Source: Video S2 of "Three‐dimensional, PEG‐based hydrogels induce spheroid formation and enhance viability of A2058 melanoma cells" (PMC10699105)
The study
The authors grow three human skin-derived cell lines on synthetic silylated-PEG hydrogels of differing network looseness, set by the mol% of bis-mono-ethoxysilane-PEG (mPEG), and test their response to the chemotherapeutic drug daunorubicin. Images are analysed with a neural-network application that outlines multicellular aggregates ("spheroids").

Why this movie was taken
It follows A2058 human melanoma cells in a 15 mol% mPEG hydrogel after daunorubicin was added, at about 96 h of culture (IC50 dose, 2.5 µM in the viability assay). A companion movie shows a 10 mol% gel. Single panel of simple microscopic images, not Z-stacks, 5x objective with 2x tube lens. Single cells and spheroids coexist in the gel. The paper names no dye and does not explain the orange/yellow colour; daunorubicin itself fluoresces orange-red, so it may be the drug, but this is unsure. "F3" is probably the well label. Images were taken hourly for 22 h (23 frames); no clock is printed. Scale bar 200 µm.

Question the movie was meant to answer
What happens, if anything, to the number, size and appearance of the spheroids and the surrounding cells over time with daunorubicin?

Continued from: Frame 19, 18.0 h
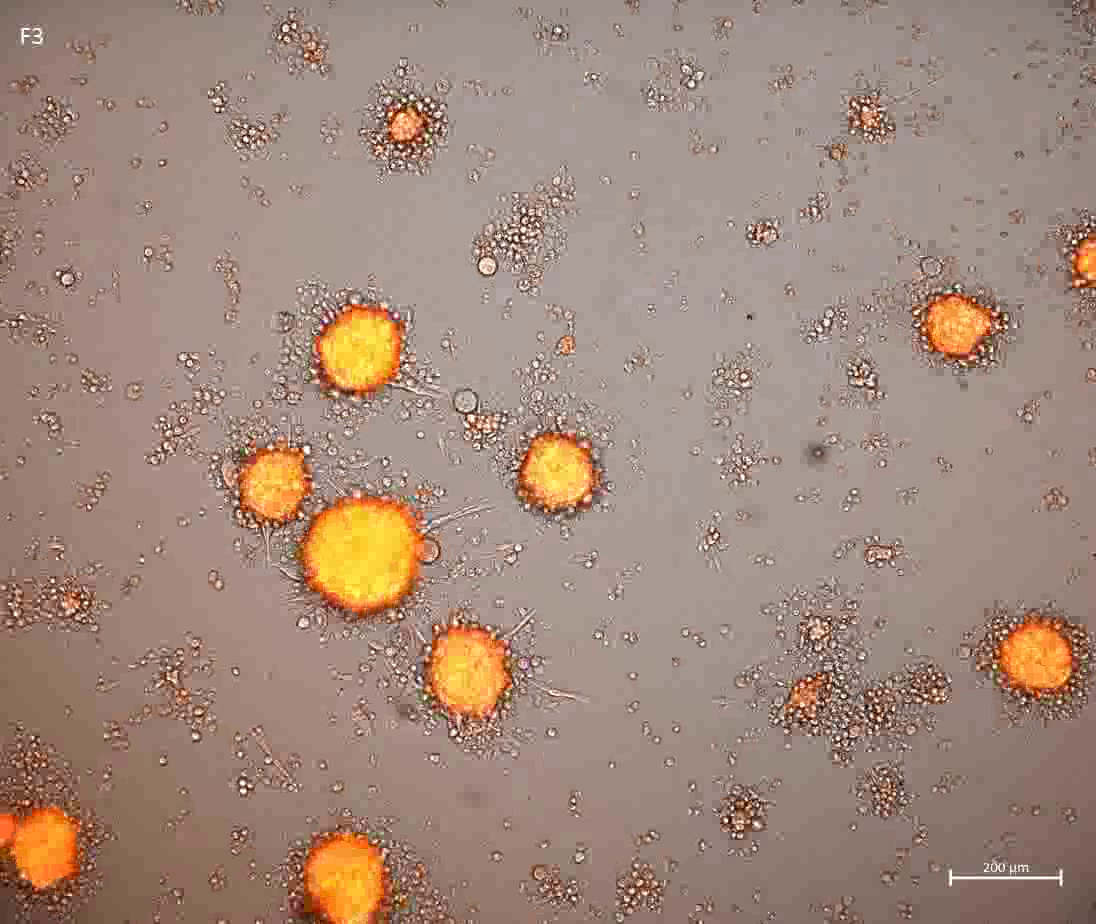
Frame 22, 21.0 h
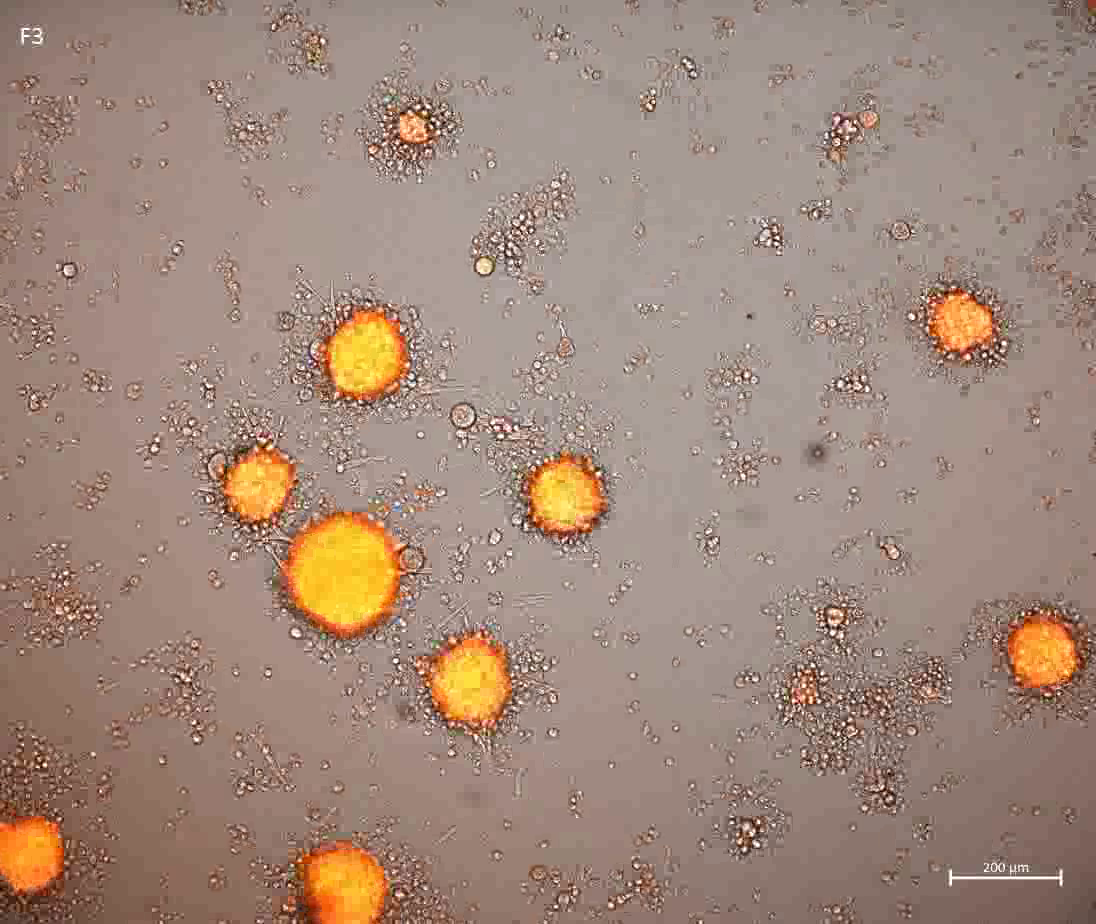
Small melanoma aggregates keep coming apart while the largest spheroid holds. The compact core of the lower-right mass loosens, the far-left cluster loses its dense centre, and the upper-right cluster thins to a few cells, one large and round. The small upper spheroid's core loses about another fifth of its width, the right-hand and upper right-hand ones about 5%, and the largest essentially none. Fewer surface contacts per cell may make small groups easier to dismantle.

The formerly motile flat cell and its counterpart near the upper right-hand spheroid are granular again. Ruptured cells would not be expected to recover, so reversible swelling or a focus change fits better. The ballooned body rides along with the largest spheroid without bursting, so it is attached. Another big cell, beside the elongated cloud, gains signal only in the latest frame. This could be late drug uptake, but the motile cell brightened briefly in the same way at 13 to 14 h, so it does not show death.

The largest spheroid's long processes retract, yet new thin ones appear on the upper spheroid, so spreading is turning over. Two peripheral aggregates, one of which had only drifted in at 10 to 12 h, have left view, which is not loss by death.

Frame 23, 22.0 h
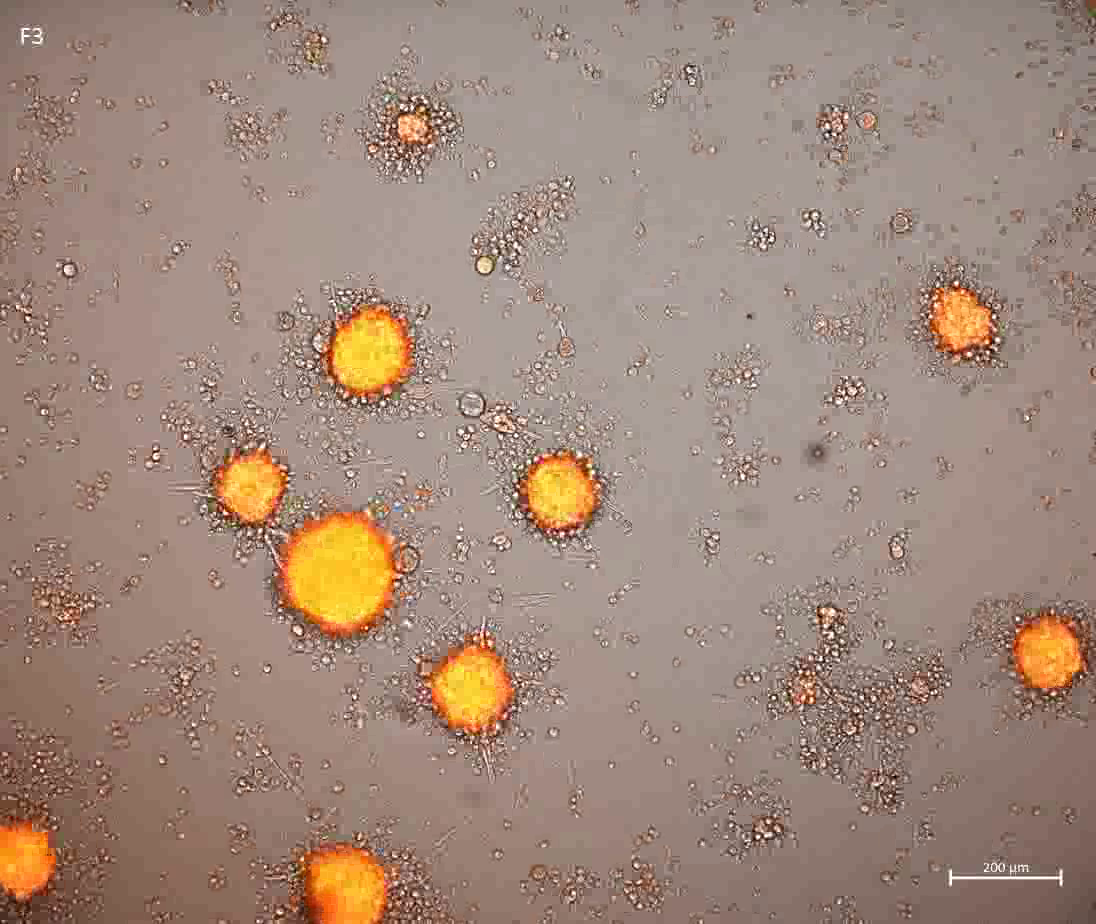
The large melanoma spheroids remain cohesive at 22 h, and some cells still pull and spread. The oval spheroid moves about 15 µm outward, while the largest, joined to it by thin strands, shifts less and keeps its distance from the central one. Others drift by a few micrometres in different directions, so the stage is not moving. As the oval spheroid moves, long straight processes appear on its leading side, suggesting traction. Processes also project from opposite ends of the lower spheroid, and one in a loose cluster lengthens. Cytoskeletal activity therefore outlasts nearly a day of drug exposure in some cells, though this says nothing about whether they can still divide.

Large cores keep their width and their halos persist, while small aggregates remain loose. The formerly motile flat cell is pale again, after being granular an hour earlier, so paling comes and goes and is a poor sign of death. The ballooned body is still intact on the largest spheroid. Daunorubicin has thus coincided with size-dependent loosening rather than wholesale collapse. Without an untreated gel or a death marker, neither the drug's role nor the fate of the shed cells is settled.

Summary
A2058 spheroids are held together by cell-cell adhesion and contractility, while surrounding cells attach weakly to gel or secreted matrix. Within 1 h of treatment, aggregates gain signal, probably daunorubicin bound inside cells. It is weaker in the largest core at 1-3 h and fills in by 6 h, consistent with inward penetration; most of the gain is complete by 6-9 h, although the display then nears saturation. Meanwhile cells still aggregate: loose groups compact and touching lobes merge by 3 h. Between 3 and 12 h, most spread cells round up, probably through stress-weakened matrix adhesion, and beads of round cells thicken at the rims. From 12 to 18 h, halos grow, smaller dense cores contract, and small aggregates loosen into clouds. By 22 h the large spheroids remain compact and some rim cells apparently still spread. Early cohesion thus gives way to size-dependent loosening. Known daunorubicin DNA damage could drive this over these hours, but the movie does not show the mechanism.

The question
The movie answers partly. About a dozen spheroids are present at 0 h, and the large ones persist to 22 h; their number changes mainly through merging (from 0-3 h) and drift into and out of view, while small clusters disperse. From 12 to 22 h the largest keeps its width (about 220 µm) and the central one loses about 5%, but the right-hand and upper right-hand cores lose about 15% and the small upper core falls from about 100 to 50 µm. Signal strengthens, mostly early; rims lose definition and halos form. Surrounding cells change from partly spread to mostly round (3 versus 12 h). The companion 10 mol% gel, also treated, shows the same pattern: its largest spheroid holds while small aggregates disperse. Without an untreated gel or death marker, neither drug causation nor killing is established.

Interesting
1. Very large round cells, about 40 µm across, persist for hours: one from 9 to 22 h beside a cluster, another from 13 h, and one on the largest spheroid from 16 h. Their paling and brightening are partly reversible, so these are not signs of death. They could be polyploid cells that replicated DNA without dividing, or swollen cells. Cisplatin induces giant cells in melanoma lines over 48 h (PMC7660656), but some large cells here existed at 0 h. Low confidence. Track a nuclear reporter with a viability dye, with and without drug.

2. Small aggregates compact by 3 h, then disperse by 18-22 h, while the largest holds. Adhesion may fail surface-first, or small groups may receive more drug per cell. The sequence is fairly certain, the cause is not. Image cadherin, cleaved caspase and drug fluorescence in size-sorted spheroids.

3. Spheroids move independently, join and separate, and long straight lines appear late. Traction is plausible, but some lines at 22 h lie away from any spheroid, so matrix strands or gel creases are possible alternatives to cell processes. Moderate confidence for movement, low for mechanism. Embed beads, label actin and collagen, and inhibit myosin.

